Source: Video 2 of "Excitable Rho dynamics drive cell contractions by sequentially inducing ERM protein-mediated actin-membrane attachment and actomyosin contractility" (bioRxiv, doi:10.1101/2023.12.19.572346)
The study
The authors film single human endothelial cells (HT-HUVEC, umbilical vein cells immortalised with hTERT), sparsely plated on collagen-coated glass without directional cues, where they move randomly and their edges extend and withdraw. They use FRET-based probes to follow the activity of Rac, Cdc42 and Rho alongside movement of the cell edge.

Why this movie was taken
It is one of a set of five, one per probe, showing an example cell. This cell stably expresses RaichuEV-Rac, a FRET probe for Rac; no drug treatment is mentioned. Left ("Localization"): where the probe is, in grey. Right ("Activity"): FRET/CFP ratio of the same cell, higher ratio meaning more Rac activity, scaled 0.7 to 1.3. No colour bar is visible; blue is presumably low and yellow high. The background outside the cell is masked black on the right. Frames are 25 s apart; the printed clock runs from 0 to 62 min. Scale bar 20 µm.

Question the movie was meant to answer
Where and when is Rac active in a randomly moving cell, and how does this relate, if at all, to local movements of the cell edge?

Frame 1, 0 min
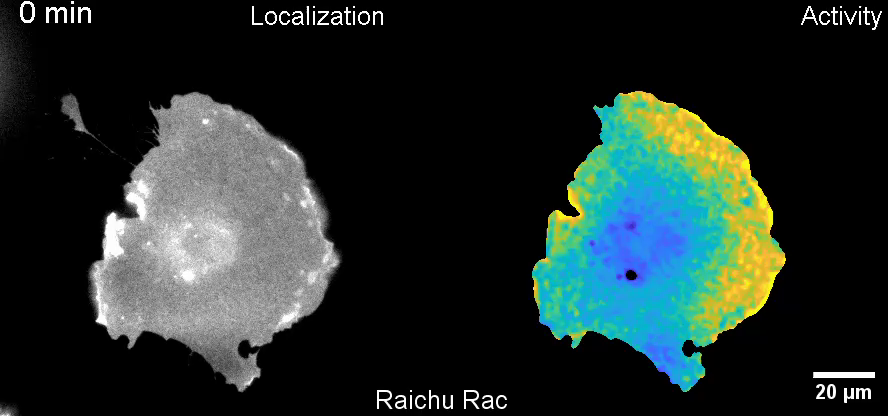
This is a single endothelial cell spread on collagen with no cue telling it which way to go, so any front and rear must come from its own signalling. Rac switches between GDP- and GTP-bound states, driven by GEFs and GAPs. From other work, GTP-bound Rac acts through the WAVE complex and Arp2/3 to build the branched actin that pushes out lamellipodia. RaichuEV-Rac changes its FRET when its Rac moiety loads GTP and binds its effector domain, so the ratio reports the local GEF/GAP balance. The movie asks whether that balance follows the advance and withdrawal of the edge.

The cell already looks polarised. Rac activity is high in a band up to roughly 20 µm deep behind one smooth, convex margin, and lowest around the nucleus and in the tapered projection. The probe itself is fairly evenly spread, with bright edge patches, probably ruffles or folds, and a perinuclear pool, so its abundance does not explain the gradient. The opposite, notched margin has only thin active rims, and a strand running out from that side is probably a retraction fibre left by earlier withdrawal. The convex side is the likely front, but one frame cannot show which edges are moving.

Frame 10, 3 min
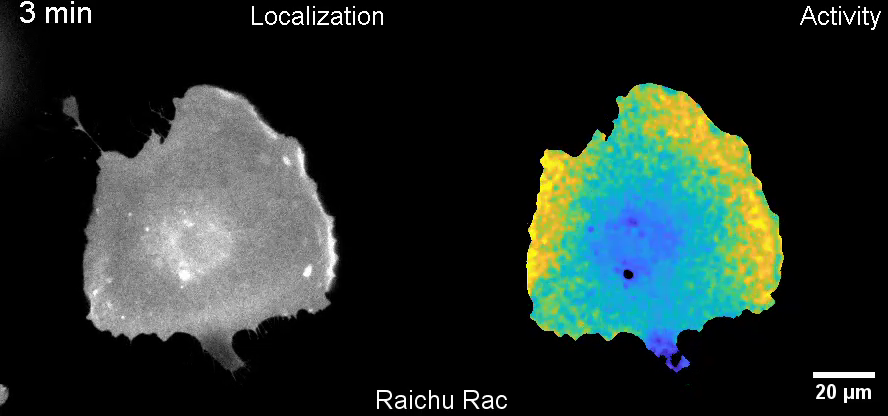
The cell is building a second Rac-active front on the notched side, so my guess of a single front on the convex side was too simple. The notch fills within about the first minute, and the margin there advances roughly 10 µm by 3 min, reaching along the strand I called a retraction fibre, but only about 2 µm nearer the tail. Rac activity grows from thin rims into a band about 10 µm deep, strongest at the upper corner. It continues to build after the notch has filled, so Rac is not simply a brief trigger. The bright ruffle-like patches on this side disappear as the lamella spreads flat, probably through Rac-driven branched actin.

The convex margin stays Rac-high and keeps ruffling, yet gains little ground, apart from a small advance at its upper end. High Rac is therefore not sufficient for net extension, perhaps because retrograde flow or weak adhesion offsets polymerisation there. Between this margin and the tail, Rac falls within the first 2 min while the edge still holds, and the edge then withdraws about 6 µm. The Rac-low tapered projection shortens by about 6 µm, consistent with contraction, though its ratio is less reliable where the signal is dim.

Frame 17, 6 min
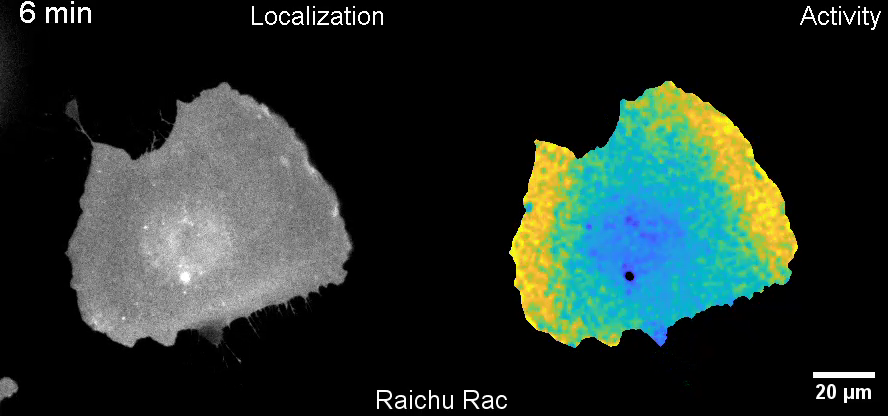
The cell is now pulling itself wide between two opposing Rac-active fronts. The newer front advances about another 5 µm, and its active band spreads round the corner toward the tail side, where Rac activity rises and the margin also extends. The convex margin, which I described as gaining little ground, now moves out by a similar amount and its bright folds thin. High Rac there thus preceded net advance by minutes, perhaps until adhesions took hold against retrograde flow.

The edges between the fronts give way. The margin between the convex front and the tail withdraws several micrometres, leaving fine retraction fibres, while the Rac-low tail shortens by roughly 8 µm. At the convex front's lower corner, Rac falls almost to its final low level by about 5 min while the edge has slipped only 2-3 µm, and the edge then gives way by about 6 µm, so here Rac loss leads the main withdrawal. Beside the notch, which reopens slightly, Rac also fades. GAPs could be switching Rac off there while Rho-driven myosin contracts, but this probe cannot show Rho.

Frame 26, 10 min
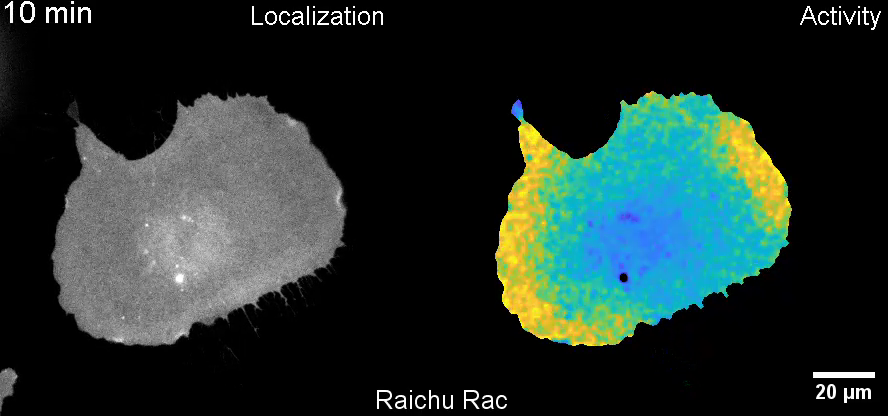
The cell is shifting its balance toward the newer front. That front advances another 4-5 µm, and its Rac-active band extends round the corner along the tail-side margin, where ruffles form and then flatten and the scallops fill in. The Rac-low tail is absorbed into this margin. Just before, the corner briefly indents while its Rac stays high, then refills by about 9 min, so active Rac seems to set where an edge can extend rather than dictating each step.

The convex front shrinks. Its apex withdraws about 4 µm between roughly 6 and 9 min, and Rac there falls over the same minutes and goes on falling after the edge settles, so neither clearly leads. GAP activity may be replacing GEF activity while collapsing adhesions stop recruiting GEFs. Rac persists behind the shoulder, which bulges several micrometres outward, but fades at the lower corner, which rounds back onto retraction fibres.

Beside the notch, the newer front's end narrows into a still Rac-high taper, probably under tension. The Rac-low tip beyond it is the dim old remnant newly included in the mask.

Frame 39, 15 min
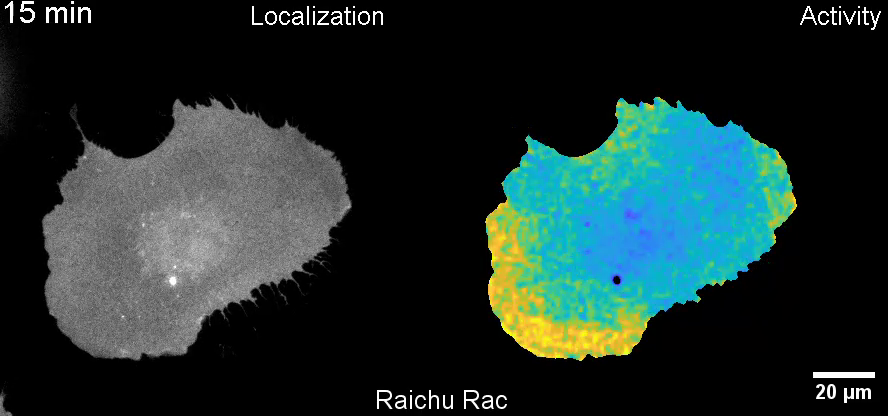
The cell is concentrating Rac activity into one front and turning toward the former tail side. The newer front's band recedes from the notch-side margin but deepens round the corner, where the edge advances 4-5 µm through a few short surges. The opposite front's Rac zone shrinks to a small patch that dims last. There the edge still bulges 2-3 µm after a ruffle flattens, while its upper shoulder and the lower corner withdraw about 5 µm, leaving retraction fibres. The fronts may compete for limited GEFs, or membrane tension may suppress the weaker one.

Near the notch, the taper thins to a strand as its Rac fades. The lobe beside it, extended by 13 min, loses most of its Rac between 14 and 15 min with little withdrawal. So Rac can fall before an edge gives way, as at the convex front's lower corner earlier, rather than in step with it as at the apex. GAPs probably switch Rac off there, but whether that lobe will now retract remains open.

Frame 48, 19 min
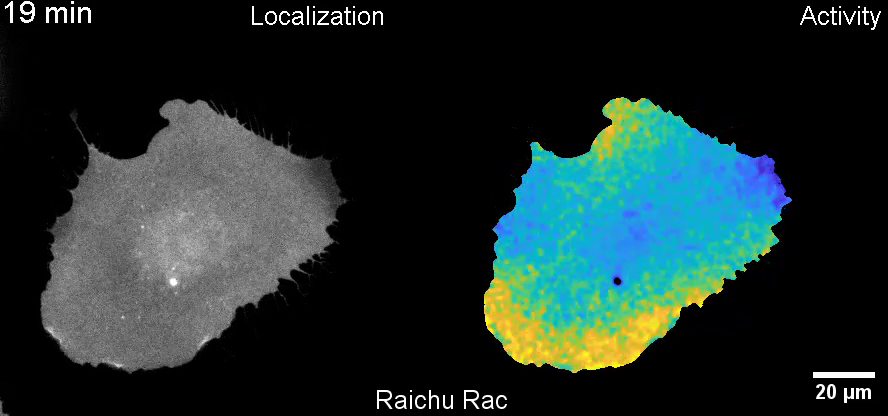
The cell is now turning its front onto the margin it previously gave up. The Rac-active band deepens on the tail side, where the edge advances 4-5 µm, and spreads along the adjoining margin that had withdrawn onto retraction fibres. The nearest concavity fills by about 6 µm as its Rac climbs, while farther along Rac rises with little advance yet. The retained fibres may offer ready-made adhesion sites.

The flanks lose Rac and pull in, with different timing. The lobe beside the strand, left open earlier, retracts about 5 µm after most of its Rac had gone. In the neighbouring margin, Rac begins to fade while the edge still creeps outward, then drops at 17-18 min as the edge gives way by about 3 µm, so Rac loss has no clear lead there. The former convex front's last Rac patch vanishes by 16 min and becomes the lowest region, though the probe is dim there. Its tip withdraws only about 2 µm and its shoulder more, so losing Rac permits retraction; contraction and adhesion release probably set its extent.

Across the notch, Rac rises locally as a small rounded lobe pushes in, so the dominant front does not suppress all others.

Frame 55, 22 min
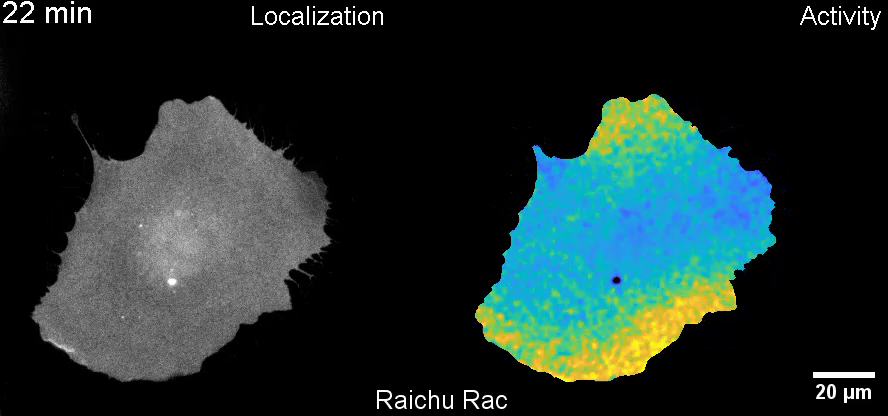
The cell is now turning its polarity axis, feeding the tail-side front at one end and a second front across the notch, while both flanks between them pull in. On the tail side, the Rac-active band slides along the margin, and the stretch where Rac had risen without movement now advances roughly 5-7 µm over retained fibres. Rac had begun to climb a minute or two before this edge moved, but it completes most of its rise as the edge advances, so only the first part of activation leads. A brief fold forms here at about 20 min and then flattens; its thin low-ratio stripe is probably motion between exposures, not Rac loss.

The band's trailing corner loses Rac yet still ruffles and edges out about 3 µm, so protrusion can outlast the peak of activity. Across the notch, the lobe broadens by a few micrometres as Rac rises through it, strengthening the case against global suppression.

The Rac-low flank beside the strand and the former convex tip each withdraw about 5 µm. The tip's ratio recovers slightly meanwhile, so deepening Rac loss is not needed to sustain retraction; myosin contraction probably drives it.

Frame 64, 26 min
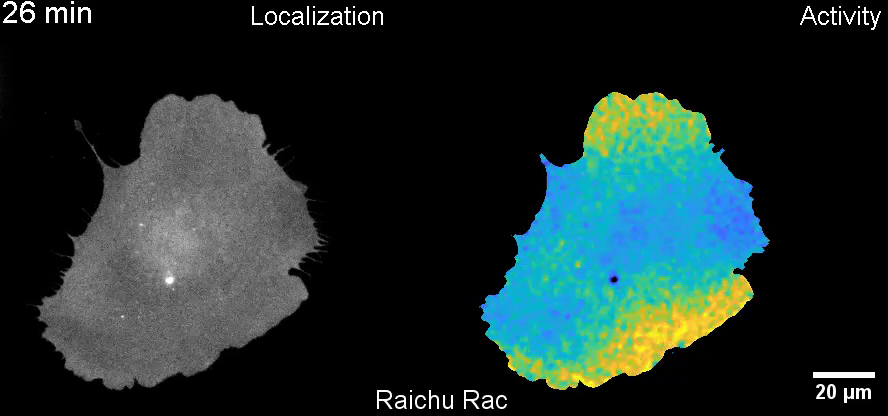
The cell is sharpening its new axis, keeping Rac on at two fronts and switching it off between them. The tail-side band stays intense as its margin advances several micrometres, and its leading corner pushes out about 6 µm beside the still retracting former convex tip. Rac-high and Rac-low edges now face each other across a narrow cleft, so the GEF/GAP balance must be set locally.

Across the notch, the lobe widens by about 4-6 µm at its sides but hardly gains at its top. At the shoulder over retained fibres, Rac rises together with extension, with no resolvable lead.

The old trailing corner loses Rac inward of the edge from 23 min and is Rac-low by about 25 min, when it pulls back about 2 µm. Rac loss again precedes withdrawal, although a thin active rim persists nearby. The former convex tip's ratio falls again as it retracts, so the recovery I noted was brief. Myosin contraction is probably narrowing both flanks.

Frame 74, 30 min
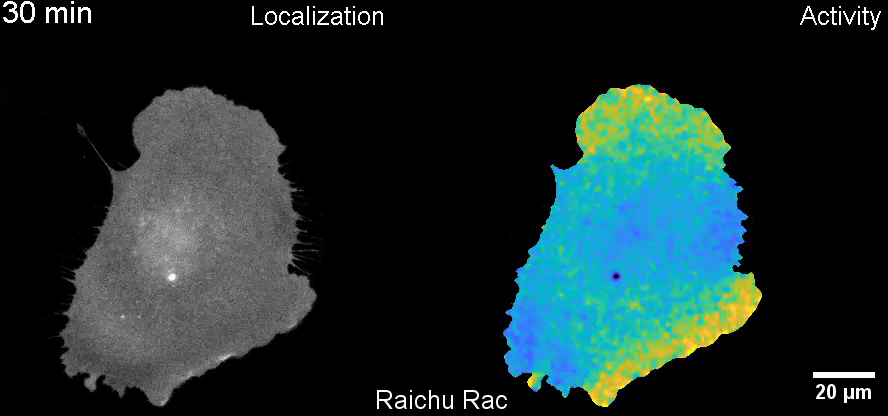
The cell is elongating along its two-front axis, with both Rac-low flanks drawn in by about 5 µm. As the fronts still reach apart, the body narrows and lengthens, leaving fresh retraction fibres. Myosin contraction with adhesion release probably drives the narrowing.

The trailing corner's thin rim, which I noted as persisting, loses most of its Rac by about 27-28 min. Only then does its margin break into notches and tooth-like tabs and pull back, by up to 8 µm, so Rac loss again leads withdrawal. A few tabs stay Rac-high, probably still held by adhesions, though their ratio is less reliable because they are so thin. One larger tab, at the end of the active band, pushes out 6-7 µm.

The tail-side band thins to roughly half its depth as much of its margin stalls and ruffles, while its leading corner gains only 2-3 µm. Across the notch, Rac spreads with the lobe, which advances about 3 µm at its top and up to 5 µm at its shoulder, so protrusion may be shifting toward that front.

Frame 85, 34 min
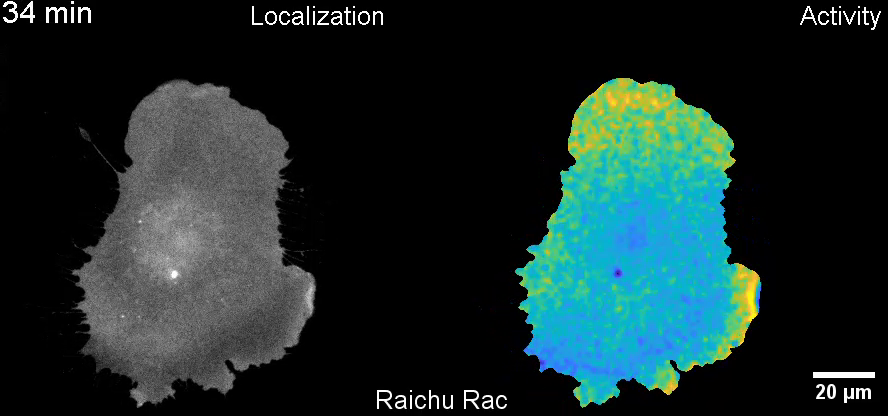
The cell is dismantling the trailing half of its tail-side front and leaning on the lobe across the notch. Rac falls first inside the trailing half of the band, leaving a rim by about 32 min. That margin then breaks into tabs and clefts without net withdrawal, and most of the rim fades, as at the old trailing corner. Rac persists nearer the leading corner, where the stalled margin resumes and gains about 6 µm, so fronts appear to be switched off piecemeal. The corner's outer edge ruffles without advancing.

The lobe stays broadly Rac-active but adds only about 2 µm. Its activity is intermediate, weaker than that of the tail-side band, so its slow advance may simply reflect a lower level of active Rac.

Both flanks still narrow. The former convex side withdraws about 5 µm as its low ratio recovers, and the lowest-Rac corner retracts about 6 µm. Beside the strand, Rac rises in patches from about 32 min while the edge stalls or slips back. Local GEF activation may be preparing a new front there, but no protrusion has followed yet.

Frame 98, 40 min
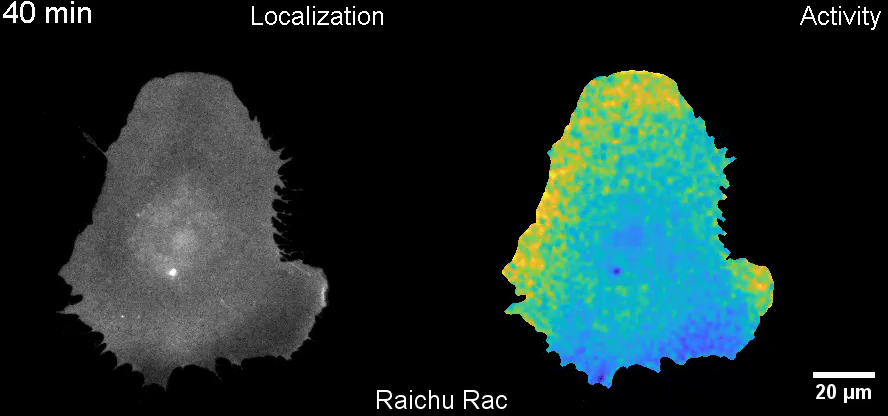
The cell is opening a third front on the flank beside the strand, so the patchy Rac rise I left open did precede protrusion. The flank bulges by 36 min as its patches merge into an active band, and its tip gains about 5 µm. Rac then strengthens in the concavity toward the lobe from about 37 min, and that edge fills by about 5-6 µm, mostly between 38 and 40 min. Local GEF activation probably spreads along the margin, with branched actin following.

The lobe now tapers. Its top stays Rac-high and gains 2-3 µm, while its shoulder away from the strand loses Rac and withdraws about 5 µm into spikes, with no clear order.

The tail-side front shrinks toward its leading corner, which still gains about 4 µm. Its trailing tabs lose Rac by about 37 min and then retract, so any hold by adhesions was temporary. The adjoining margin, Rac-low by 39 min, has barely withdrawn; by precedent it should retract next.

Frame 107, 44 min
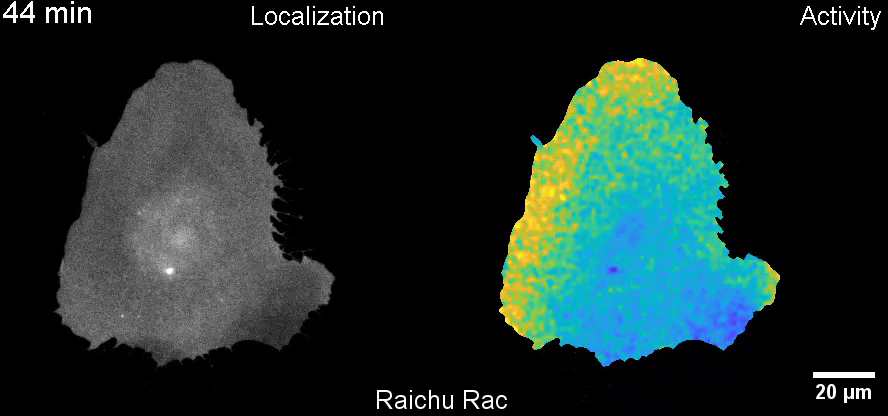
The cell is joining its patches of activity into one broad Rac-active front on the strand-side flank and turning toward it. The band deepens to roughly 15 µm and reaches round into the old trailing corner, where the tabs and clefts fill by about 42 min to make a smooth margin about 5 µm further out. Rac there is only intermediate as filling begins and strengthens during and after it, so activation does not clearly lead extension here. Farther up, the already active flank gains 4-5 µm, again after Rac had risen.

The Rac-low margin I expected to retract has done so, pulling in steadily by about 6-7 µm onto retraction fibres. Its ratio recovers slightly, so renewed Rac loss is not driving it; myosin probably is.

The lobe stays Rac-high and gains 3-4 µm while tapering. The tail-side front fades to a small rim at its leading corner, which narrows to a point yet edges out about 2 µm, so it is probably nearly spent.

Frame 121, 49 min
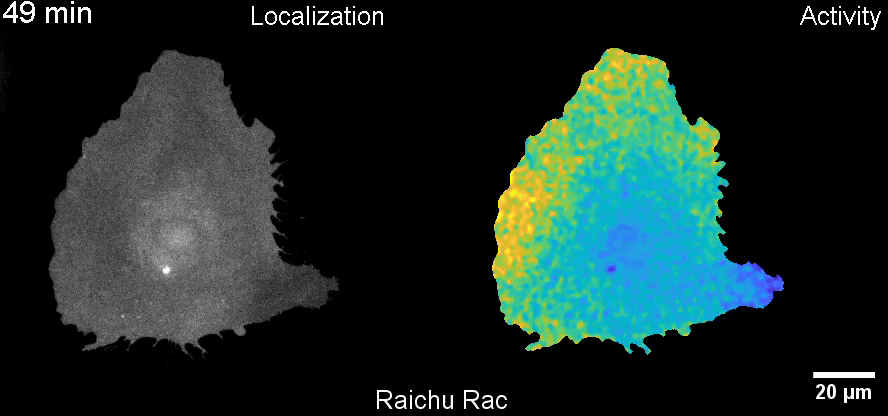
The cell is turning its spent tail-side front into a trailing tail, roughly opposite the strand-side flank it now favours. The leading corner keeps a small Rac-high tip that ruffles and reaches out about 3 µm until about 46 min, then loses its Rac by 47 min. Its lower margin withdraws by up to about 10 µm, leaving a narrow, Rac-low projection whose tip then slips back only about 2 µm. Remaining adhesions probably hold the tip while myosin narrows the neck; the ratio is less certain here because the probe is dim. The rest of the tail-side margin, back to the old trailing corner, pulls in by about 5 µm.

On the flank, Rac was already high before the margin moved. A fold at 46 min flattens and the edge surges by 47 min, for a total gain of up to 9 µm. The band then shrinks around this bulge: Rac fades at the old trailing corner without clear withdrawal, and toward the lobe, where the edge becomes scalloped.

The lobe tapers but gains 3-4 µm. At the former convex shoulder, a small bulge forms by 46 min as Rac begins to rise, with no clear lead.

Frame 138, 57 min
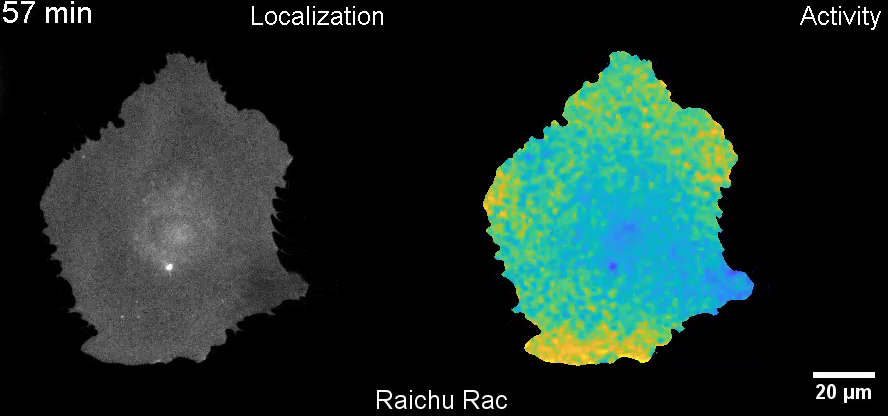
The cell is rebuilding a front on the tail-side margin that had just pulled in, so withdrawal there was not final. A Rac-active rim forms along the fibre-fringed margin near the old trailing corner by 52 min, while the edge has hardly moved. It deepens to about 10 µm as the gaps between fibres fill and the edge advances 8-10 µm, mostly after 53 min. The band then spreads along the margin to about 40 µm wide. Branched actin probably fills in between fibres that are still attached.

The former convex shoulder also becomes Rac-active as its bulge extends several micrometres, ruffling briefly at 54 min, with no clear lead.

The strand-side front is being dismantled from its ends. It shrinks to a small patch that still edges out about 4 µm, while its end toward the old trailing corner, where Rac has fallen, withdraws about 5 µm and its end near the lobe scallops and slips back. The lobe's activity turns patchy as its top slips back 2-3 µm.

The Rac-low tail shortens by about 10 µm, so whatever held its tip has yielded, probably to myosin pull.

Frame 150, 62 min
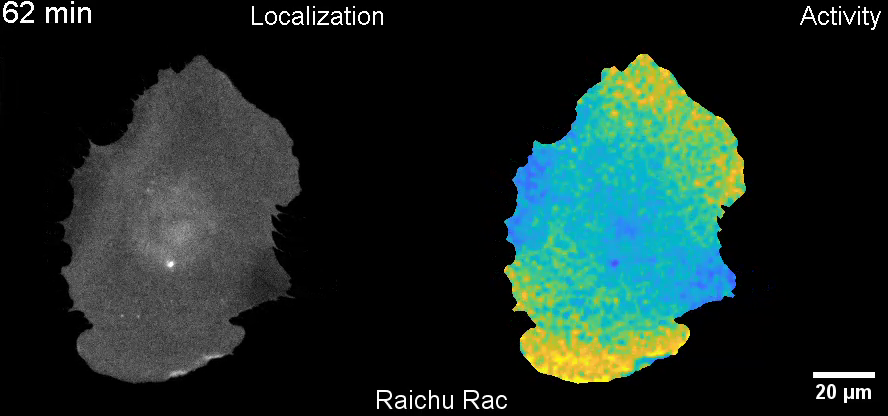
The cell ends the movie with two broad Rac-active fronts and two Rac-low flanks drawing in between them. The tail-side front keeps strong Rac as its margin gains about 6 µm and its tail-side end spreads some 12 µm. A fold there flattens by 58 min and another forms at 62 min; its low-ratio stripe is again probably motion.

Opposite, the lobe and the former convex shoulder join into one Rac-active band as the concavity between them fills by about 5 µm, mostly by 60 min, with no clear lead.

The strand-side flank loses its last Rac patch within the first minute as its edge stops and turns back, then withdraws by up to 10 µm while its ratio keeps falling. Rac loss and withdrawal run together here, and the side of the lobe facing this flank is drawn in too. The tail shortens another 6 µm. Rac rises modestly beside the old trailing corner without advance.

Overall, active Rac near the edge rises and falls closely with how fast that edge is advancing, while adhesion and contraction probably set how far it moves.

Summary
Without a cue, this endothelial cell repeatedly makes and dismantles its own fronts. Rac cycles on and off under local GEFs and GAPs; from other work, active Rac drives branched actin through WAVE and Arp2/3. At 0 min Rac is high behind the convex margin, and by 3 min also on the notched side. As the convex front fades by 15 min, the newer front travels round the cell, about 200° between 8 and 42 min, with withdrawal following behind it. A lobe across the notch becomes a second front (19-26 min), and the cell elongates between the two until about 34 min while Rac-low flanks pull in. A strand-side front joins the lobe's by 44 min as the travelling front decays into a tail. From 52 min the tail-side margin reactivates, and by 62 min it opposes a front joining the lobe to the former convex shoulder. Adhesion and myosin, not imaged here, probably shape how far edges move. The perinuclear region ends only about 7 µm from its start, so the cell reshapes more than it travels.

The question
The movie answers "where" clearly for this cell: Rac is high in bands about 5-20 µm deep at extending margins, and low around the nucleus and in most withdrawing flanks and tails. The most Rac-active stretches of edge were advancing 79% of the time and withdrawing 4%; the least active were withdrawing 95%. On "when", Rac in the outer 5 µm follows edge speed closely and in a graded way (correlation about 0.7), best if Rac is taken 25-50 s after speed, so at 25 s sampling it does not lead overall. A companion cell carrying the RhoB sensor gives the opposite sign. In other cells, too, Rac tracks protrusion with little delay (PMC10724141). Single episodes vary. Rac partly rose before extension at 34-40 and 52-53 min, but mostly with it at 19-22 and 41-44 min. It fell before withdrawal at 2-6, 14-18 and 24-28 min, but together with it at the apex (6-9 min) and at 57-62 min. Because Rac fades as an advance slows, it can already be low when the edge turns back, so early loss need not be the trigger. Rac-high margins also stalled (0-3, 28-30 min). One unperturbed cell cannot establish causation or a typical lag.

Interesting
1. The front travels round the cell and later re-forms on margins that had withdrawn onto retraction fibres (19-22, 52-53 min). Rac may spread sideways as a wave, as described for Rho GTPases in other migrating cells (PMC7380942), with retained adhesions helping. The pattern is clear, the cause a guess. Image paxillin with the probe and cut fibres by laser ahead of the front.

2. Opposing fronts coexist, and Rac-high and Rac-low edges face each other across a narrow cleft (26 min). This argues against strict global suppression by a dominant front, though partial competition remains possible. I am fairly sure of the pattern, less of the mechanism. Activate Rac optogenetically at one edge, measure it at others, and map GEFs and GAPs.

3. Some retracting edges regain ratio slightly while still withdrawing (22, 34, 44 min). Rac may need only to fall for retraction to start, with contraction sustaining it; a rise of Rac during retraction has been reported elsewhere (PMC8942371). The edge may also simply be moving back into more active cytoplasm, and the probe is dim there, so confidence is low. Compare a binding-dead probe, follow Rho and myosin in similar retractions, and inhibit ROCK during withdrawal.

